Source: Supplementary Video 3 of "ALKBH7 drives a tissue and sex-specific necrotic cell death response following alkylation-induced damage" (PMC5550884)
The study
The authors disrupt ALKBH7, a mitochondrial protein, in human 293T cells and in mice, and test how cells and tissues respond to alkylating agents such as MMS (methyl methanesulfonate).

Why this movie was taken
It is one of six time-lapse movies of live human embryonic kidney 293T cells. This one shows a control line (called control-sh in the movie legend; the text describes a control-sg line, made with a CRISPR vector targeting the AAVS1 locus), with ALKBH7 intact, after 1 hour in 1.2 mM MMS in serum-free medium (the methods say 1.0 mM). Companion movies show mock-treated cells and ALKBH7-targeted lines. Single panel: a grey transmitted-light image with a green channel overlaid; the paper does not say what the green reports. The methods give one frame every 20 min; 80 frames would span about 26 h if this holds. No clock or scale bar is visible in the frames supplied; the time between treatment and the first frame is not stated.

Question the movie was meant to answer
Do the shape, attachment and integrity of control cells change after MMS exposure, and if so how and when?

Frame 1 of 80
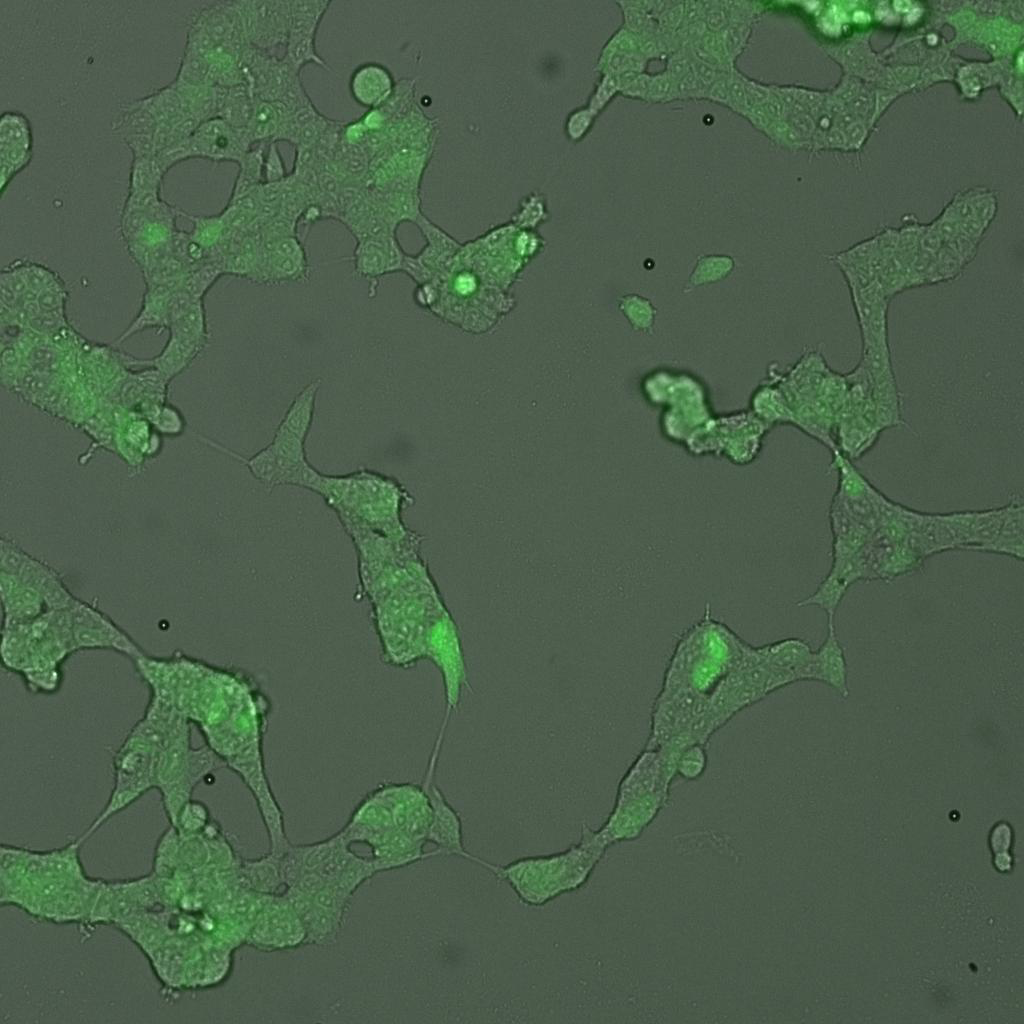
These are human embryonic kidney 293T cells, an adherent line that spreads on the dish through actin-supported adhesions and grows as loosely joined islands. Their shape depends on ATP, a working cytoskeleton and an intact plasma membrane, so shape can report damage. MMS methylates DNA bases, and base-excision repair removes many of these lesions, creating strand breaks that activate PARP1. In other work, excessive PARP1 activity drains NAD and then ATP, and ALKBH7 is needed for the mitochondrial collapse and programmed necrosis that can follow. These control cells keep ALKBH7, so the movie asks whether they stay attached and intact, and if not, whether they swell and lyse, bleb and fragment, or simply round up.

At this first time point most cells still hold their adhesions and cell-cell contacts: they lie flat in continuous islands, nuclei are discernible in many, and fine protrusions and thin bridges link neighbours. Any methylation damage has therefore not yet produced widespread detachment or lysis. A few round cells and piled clusters sit on or beside the islands; they could be mitotic, loosely attached or already dying, and one frame cannot separate these. The fluorescent signal varies between cells, with a few very bright, but its identity is unknown, so I do not read it as viability.

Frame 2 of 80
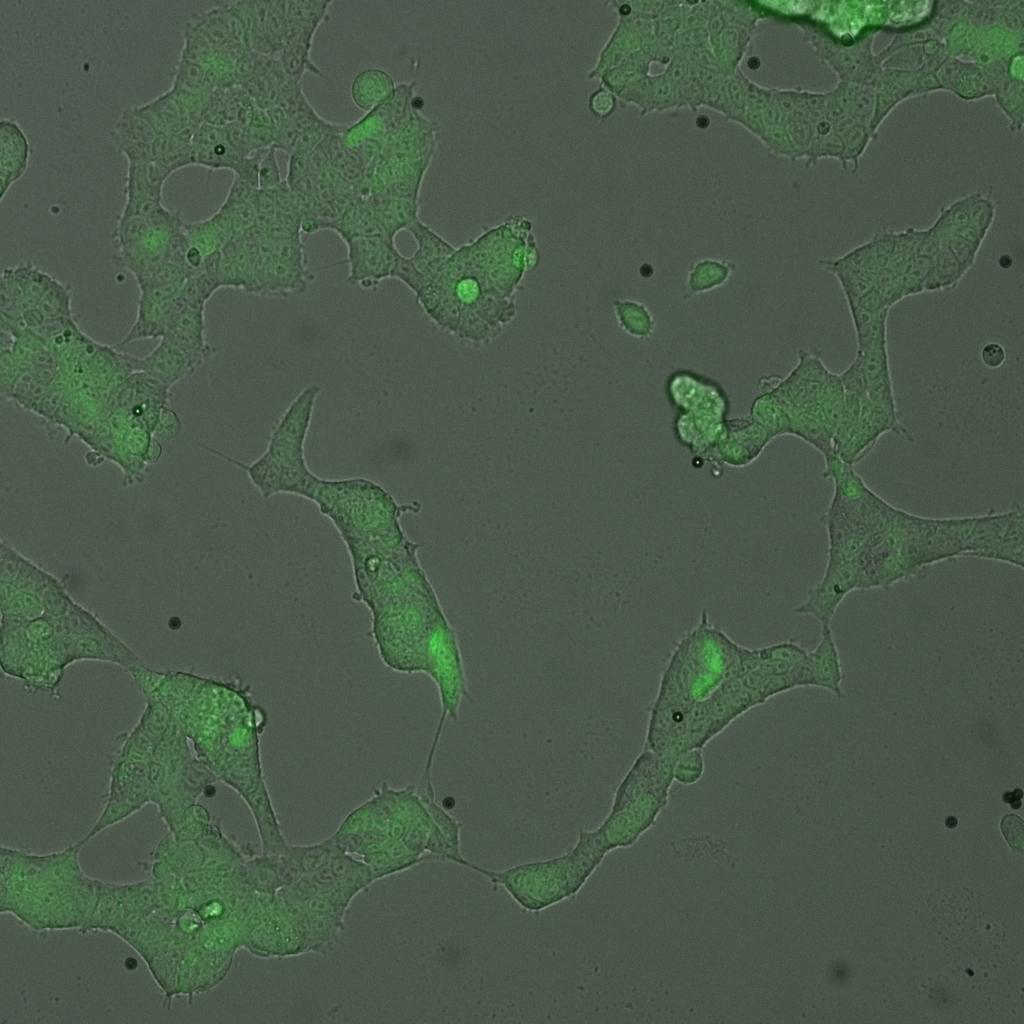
The control cells keep working as an attached, motile sheet over this interval, probably about 20 minutes: islands hold their outlines, nuclei stay discernible, and most bridges between neighbours persist. Several small gaps inside the lower-left islands narrow to slits or close, which suggests that cells are still extending their margins and that actin assembly and ATP supply remain adequate. The two isolated cells also stay attached, with slightly more pointed ends.

The clearest shape change is local. At the edge of the upper-right island, a cell on a narrow stalk loses the stalk and becomes a round body beside the island, probably by retracting its process and rounding. Mitotic entry, ordinary retraction or early injury could each do this. A nearby piled cluster shifts and compacts but remains in place.

I see no widespread swelling, blebbing or lysis. Focus differs between the frames, so the flatter look and dimmer fluorescence are not evidence of a cellular response.

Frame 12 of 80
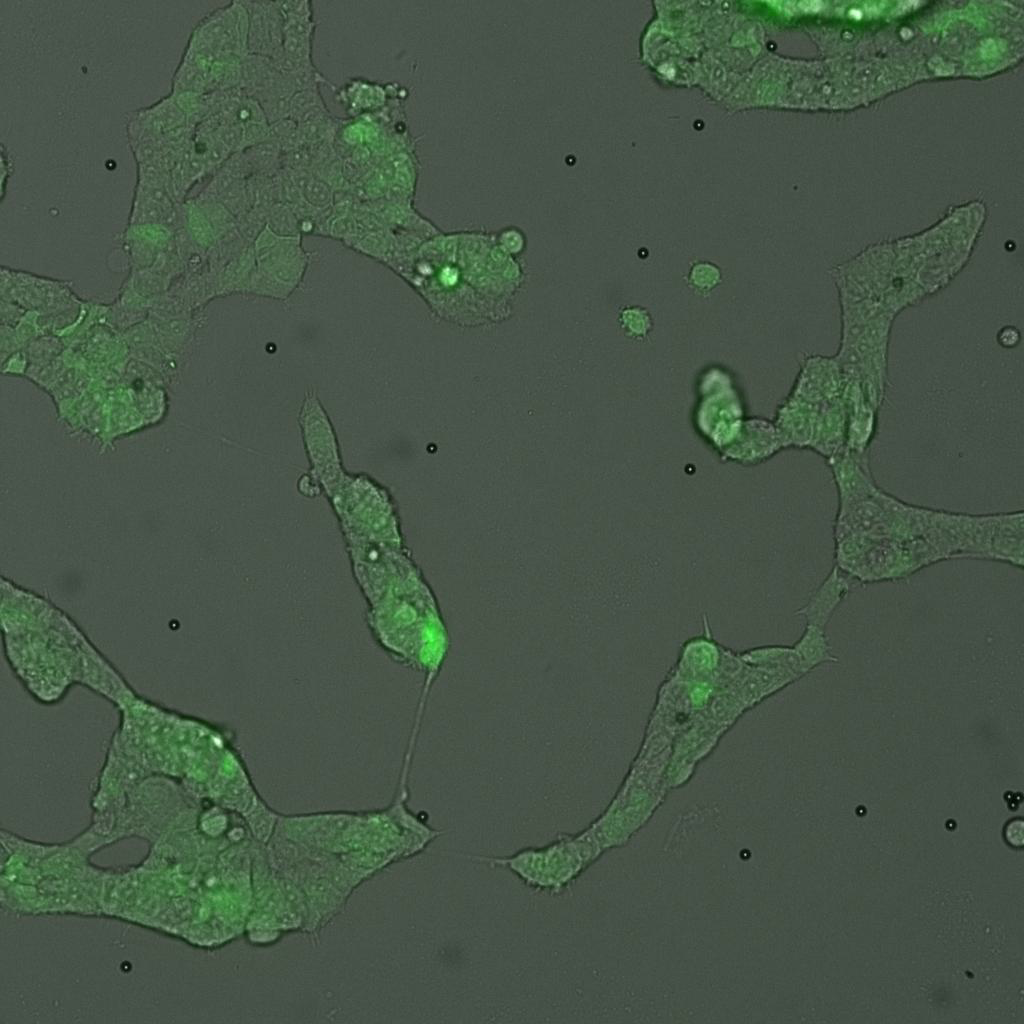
The control cells are remodelling towards compact, smooth-edged islands while staying attached, over about 3.3 hours if the 20-minute interval holds. The upper-left island closes its large gap progressively to a slit and the lower-left gaps shrink, while outer margins draw inward, most clearly in the upper-right island. The central strand pulls in its side process early and shortens its tail, so the tether to the lower-left island bears more of the link, and the bridge from that island to the diagonal strand thins to a fine thread without clearly parting. Gaps also close in the mock-treated companion population, but there the margins spread outward, so the inward pull of the edges is the part that probably follows methylation stress. Stronger actomyosin contraction or weaker edge adhesion could cause it.

One cell shows clearer injury: the round cell atop the upper-left island stays smooth, then breaks into a blebbed cluster late in the interval, resembling apoptosis, although morphology alone cannot establish it. The two isolated cells also lose their pointed ends and round up, with short spikes that are probably retraction fibres. The sheet shows no widespread swelling or lysis, which argues against general ATP collapse so far.

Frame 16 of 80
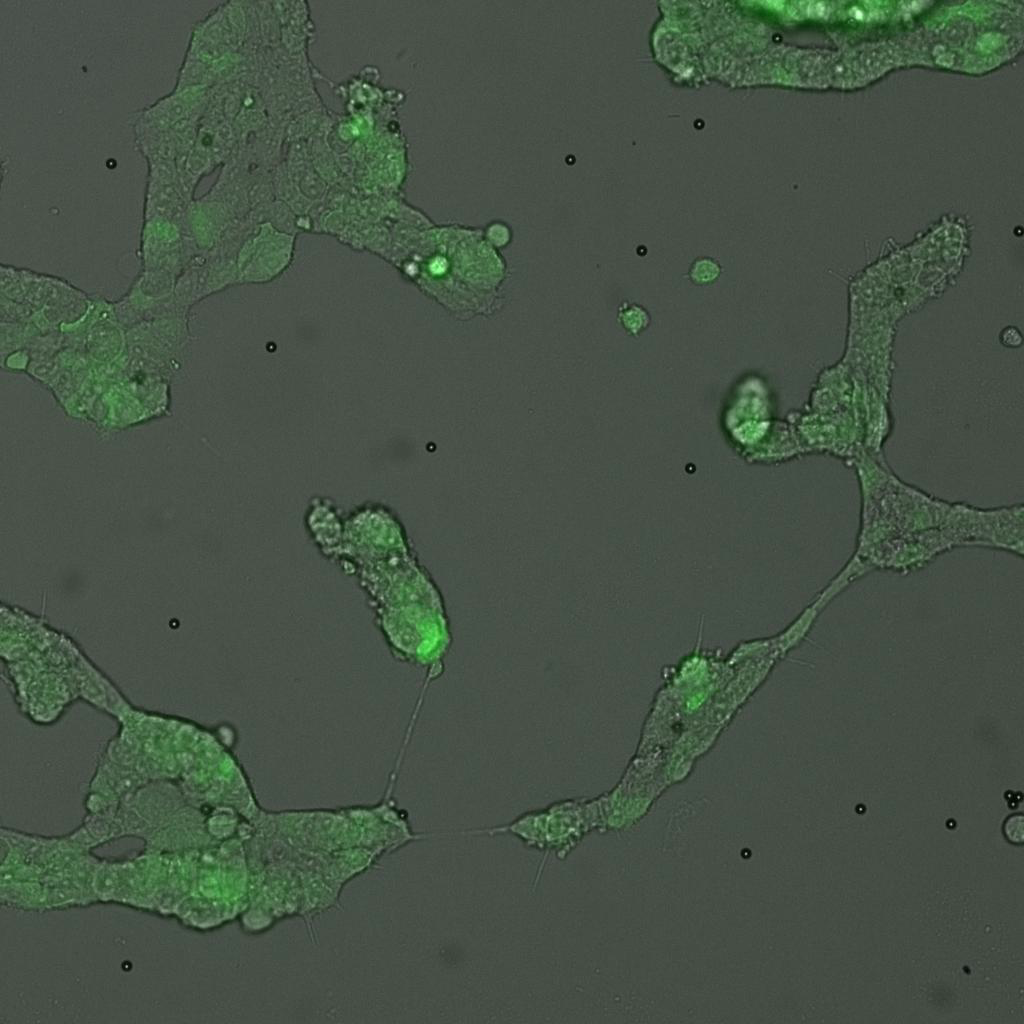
Injury is spreading from single cells into the narrow strands, where cells are contracting and blebbing. Over about 80 minutes (if the 20-minute interval holds), the upper cell of the central strand first holds its long process, then pulls it in within a single frame interval and becomes a knobbly round body. Small blebs then line the rest of that strand. By the end, the branched strand on the right, the tip of the diagonal strand and its round cell are also beaded, and the neck joining these two strands has stretched thin.

Cortical actomyosin is probably contracting while adhesions and membrane-cortex attachment weaken. In apoptosis, caspase-cleaved ROCK1 drives such blebbing, but PARP1-linked energy failure can also cause blebs, so shape alone does not settle the pathway. The upper-left island stays mostly flat and smooth, perhaps because its cells have more neighbours and adhesion. Tethers persist, and I see no widespread ballooning or lysis.

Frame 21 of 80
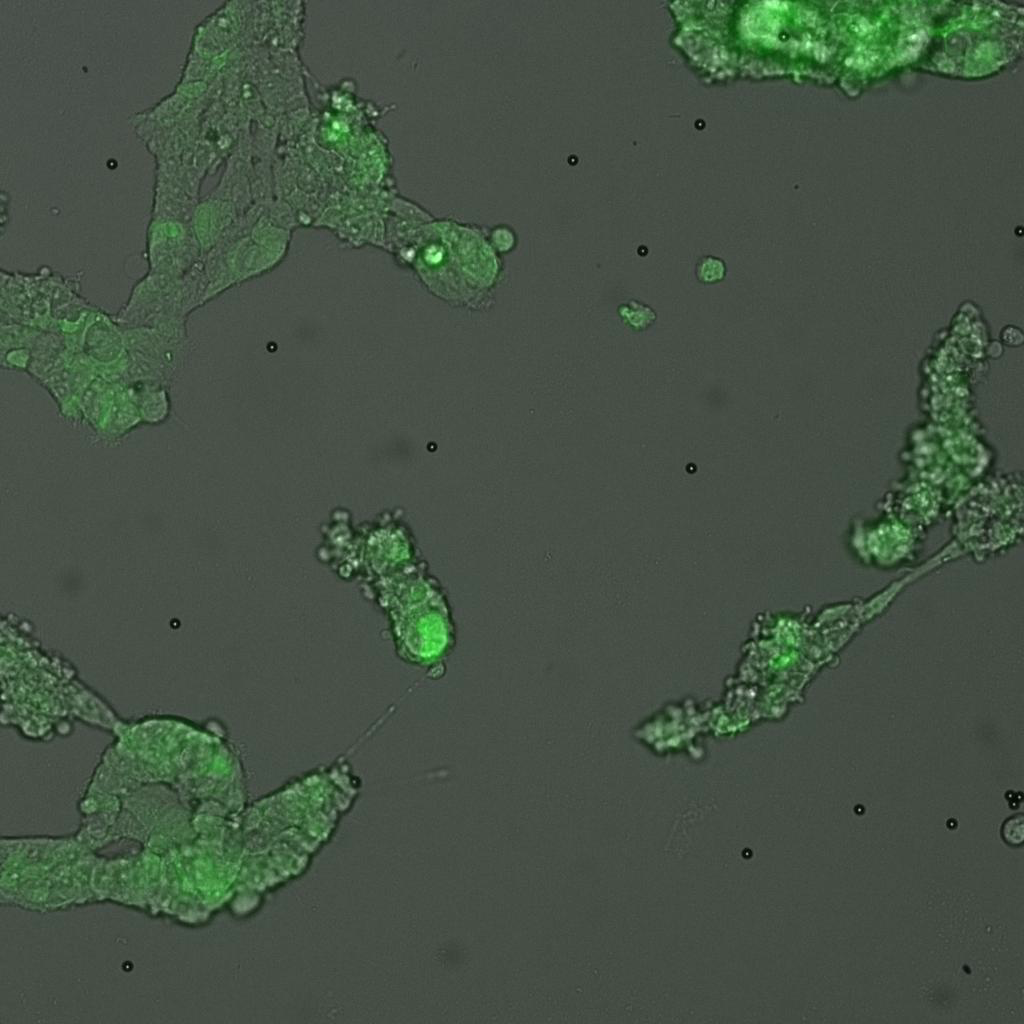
The control cells are losing their hold on the dish as blebbing and contraction spread from the strands into the island edges, over about 100 minutes if the 20-minute interval holds. The branched strand collapses first: its upper arm shortens sharply within one frame interval, then more slowly, becoming a heavily blebbed rope. The diagonal strand resists longer, until its fine thread to the lower-left island gives way one to two frames before the end. Its tip and the island's pointed arm then pull back in opposite directions, leaving a scrap of thread between them, which suggests both were under tension.

Adhesions are probably failing under actomyosin tension. Sustained contraction would need some remaining ATP, although elastic recoil could explain part of the final snap. Blebs now also cover the lower-left island's side lobe and stud the upper-right island's retracting margin, while the upper-left island's core stays flat. Contraction with blebbing resembles apoptosis more than swelling lysis, but shape cannot prove caspase activity or exclude an ALKBH7-dependent programmed necrosis, and I see no clear lysis.

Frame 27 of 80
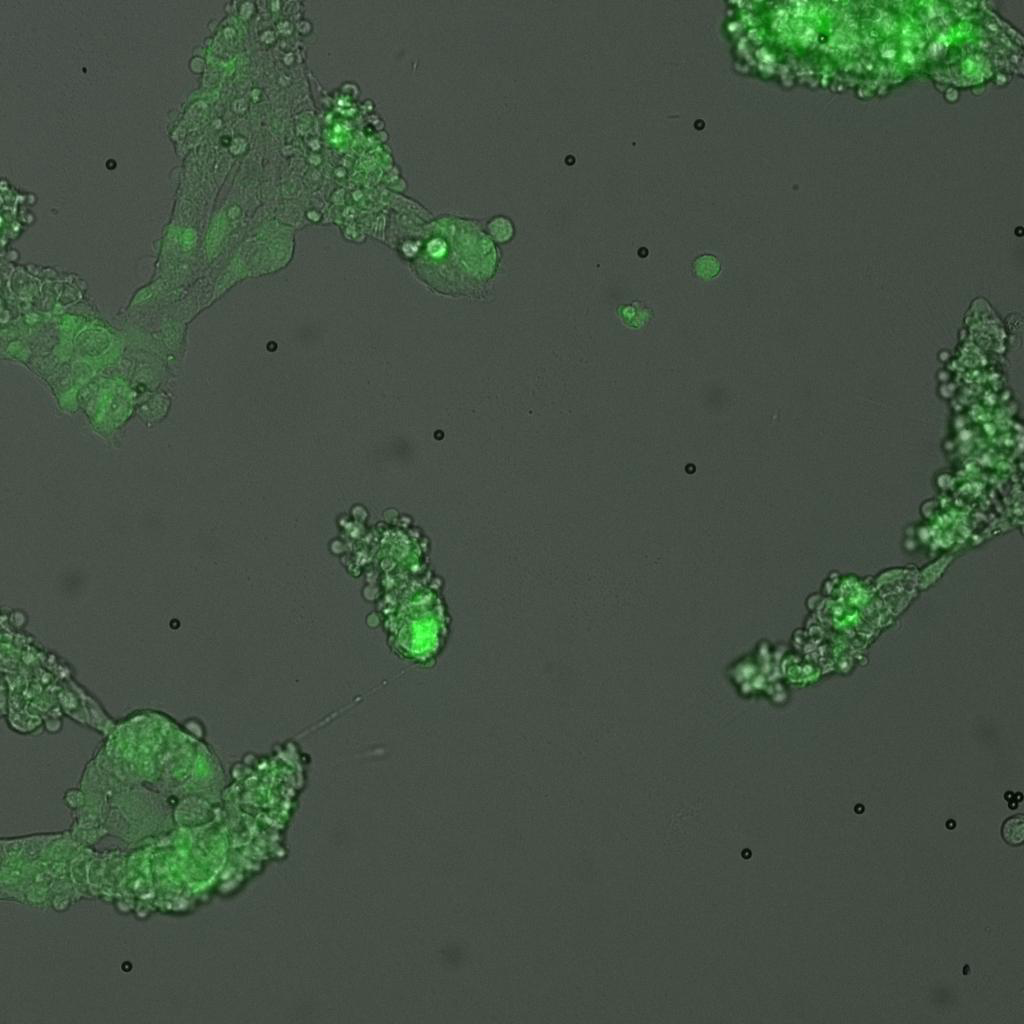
Blebbing now dominates most of the control cells and has reached the islands that had resisted it, over about 2 hours if the 20-minute interval holds. The diagonal strand pulls toward the branched strand, fastest in the first interval and then slowing, so its tension is probably being spent as its adhesions release. The lower-left island's side lobe shortens and roughens, and the upper-right island's margin becomes densely blebbed. The upper-left island draws in its outer corner and grows round blebs over its flat core, but many of its cells stay spread, as does the lower-left dome.

Blebs are also larger than before, consistent with weaker membrane-cortex attachment or poorer bleb retraction as ATP falls; frames this far apart cannot show single bleb cycles. The two isolated bodies behave differently from each other, one rounded and one knobbly, but neither gains area, so they show no swelling. Both are no larger than the island nuclei, so they may be fragments rather than whole cells. Most cells remain anchored, with no clear lysis.

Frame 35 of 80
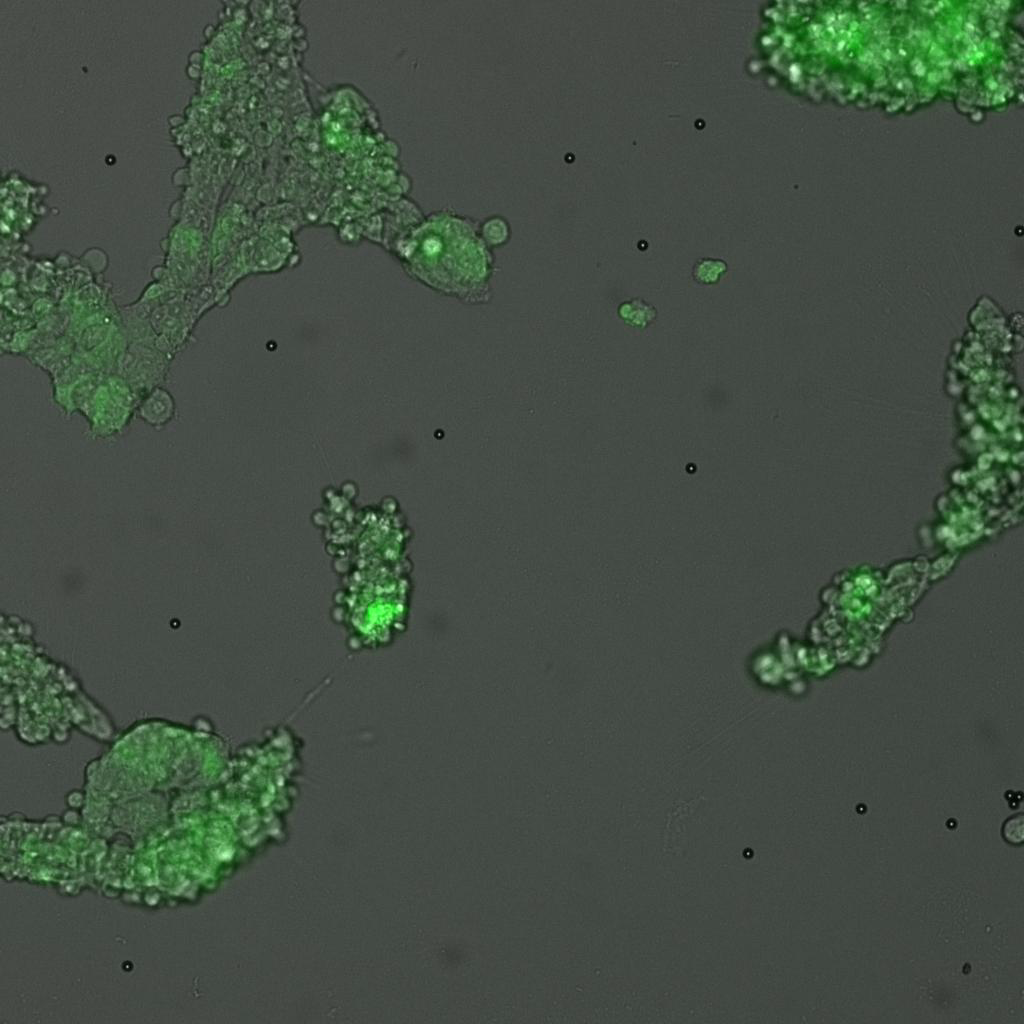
The last spread cells are being drawn into the blebbing state, more slowly than the earlier strand collapses, over about 2.7 hours if the 20-minute interval holds. Blebs now crowd the upper-left island's once-flat upper core and the lower-left island's outer arm, while the upper-right island pulls in its smooth side extension. The lower-left dome and the upper-left island's lower corner remain flatter. The central strand compacts, its brightest cell loses its smooth outline, and it drifts increasingly across the dish, still tethered, suggesting few firm adhesions remain.

A round body on the upper-left island's side cell persists in almost the same place. It was already there near the start, before blebbing spread, so it may be an attached fragment or rounded cell rather than a damage-induced bleb. If it is a bleb, it has stalled, since blebs in cycling cells retract within one or two minutes [PMC4632591]. One rounded isolated body loses about a tenth of its area and becomes lobed, which argues against swelling there. Prolonged blebbing without clear rupture fits apoptosis or a slow programmed necrosis, and shape cannot choose between them.

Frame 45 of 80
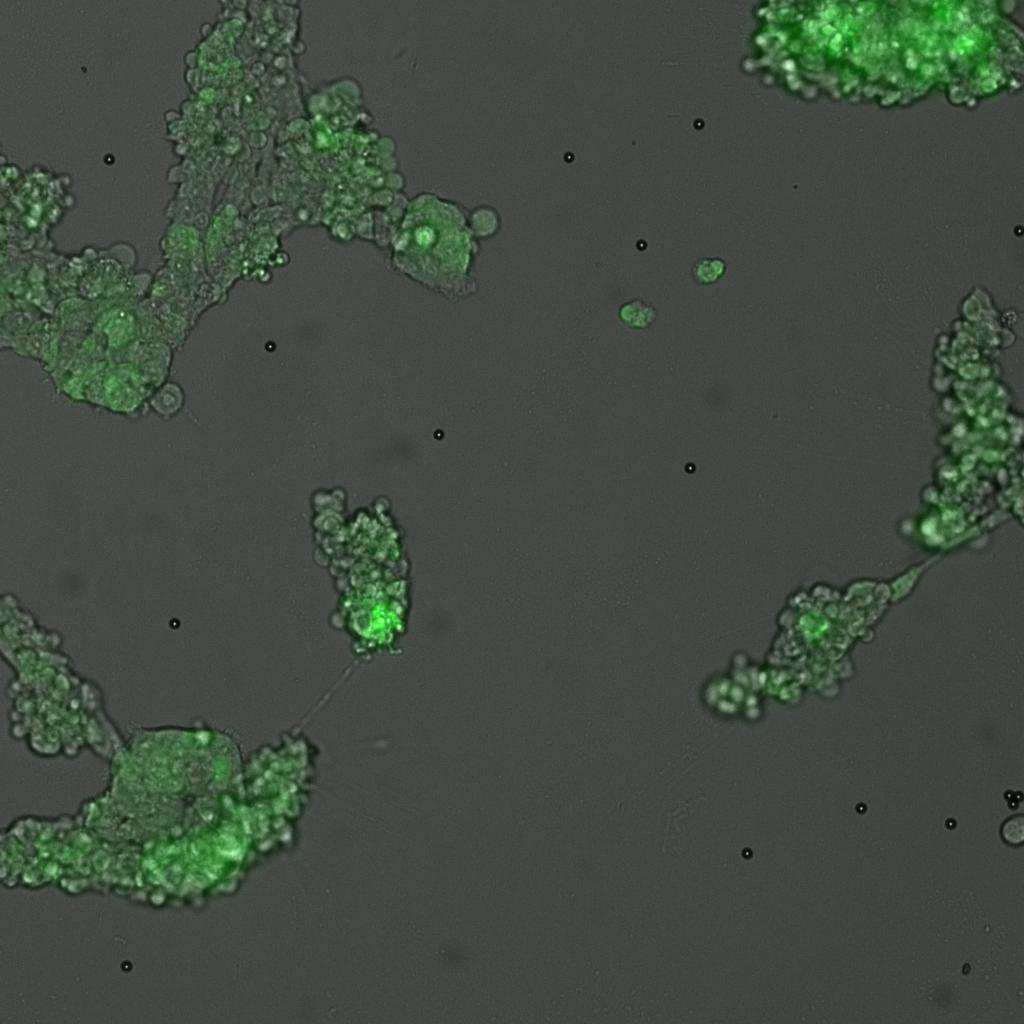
The control cells are now blebbed bodies with weak anchorage, and they change slowly over about 3.3 hours if the 20-minute interval holds. The diagonal strand reverses its earlier pull and slides steadily away from the branched strand, drawing their neck into a thin thread, while the isolated bodies stay in place. The branched strand's side also shifts outward, so contraction no longer dominates there. Relaxing tension and passive drift of poorly attached cells are the likeliest causes.

The upper-left island's lower corner still retracts, leaving short spikes that are probably retraction fibres, and small blebs break out on a margin that had been smooth. The lower-left dome stays broad but shifts sideways. The round body on the side cell persists.

The diagonal strand's bright cell swells a round fluorescent bleb from its top midway, which is gone one frame later, while the brightest signal gathers into a compact round body beneath. That bleb may have retracted, been shed or burst; the strand's total fluorescence does not fall, so no large loss of reporter is evident. Elsewhere I see no clear rupture, so slow blebbing injury still fits better than abrupt lysis.

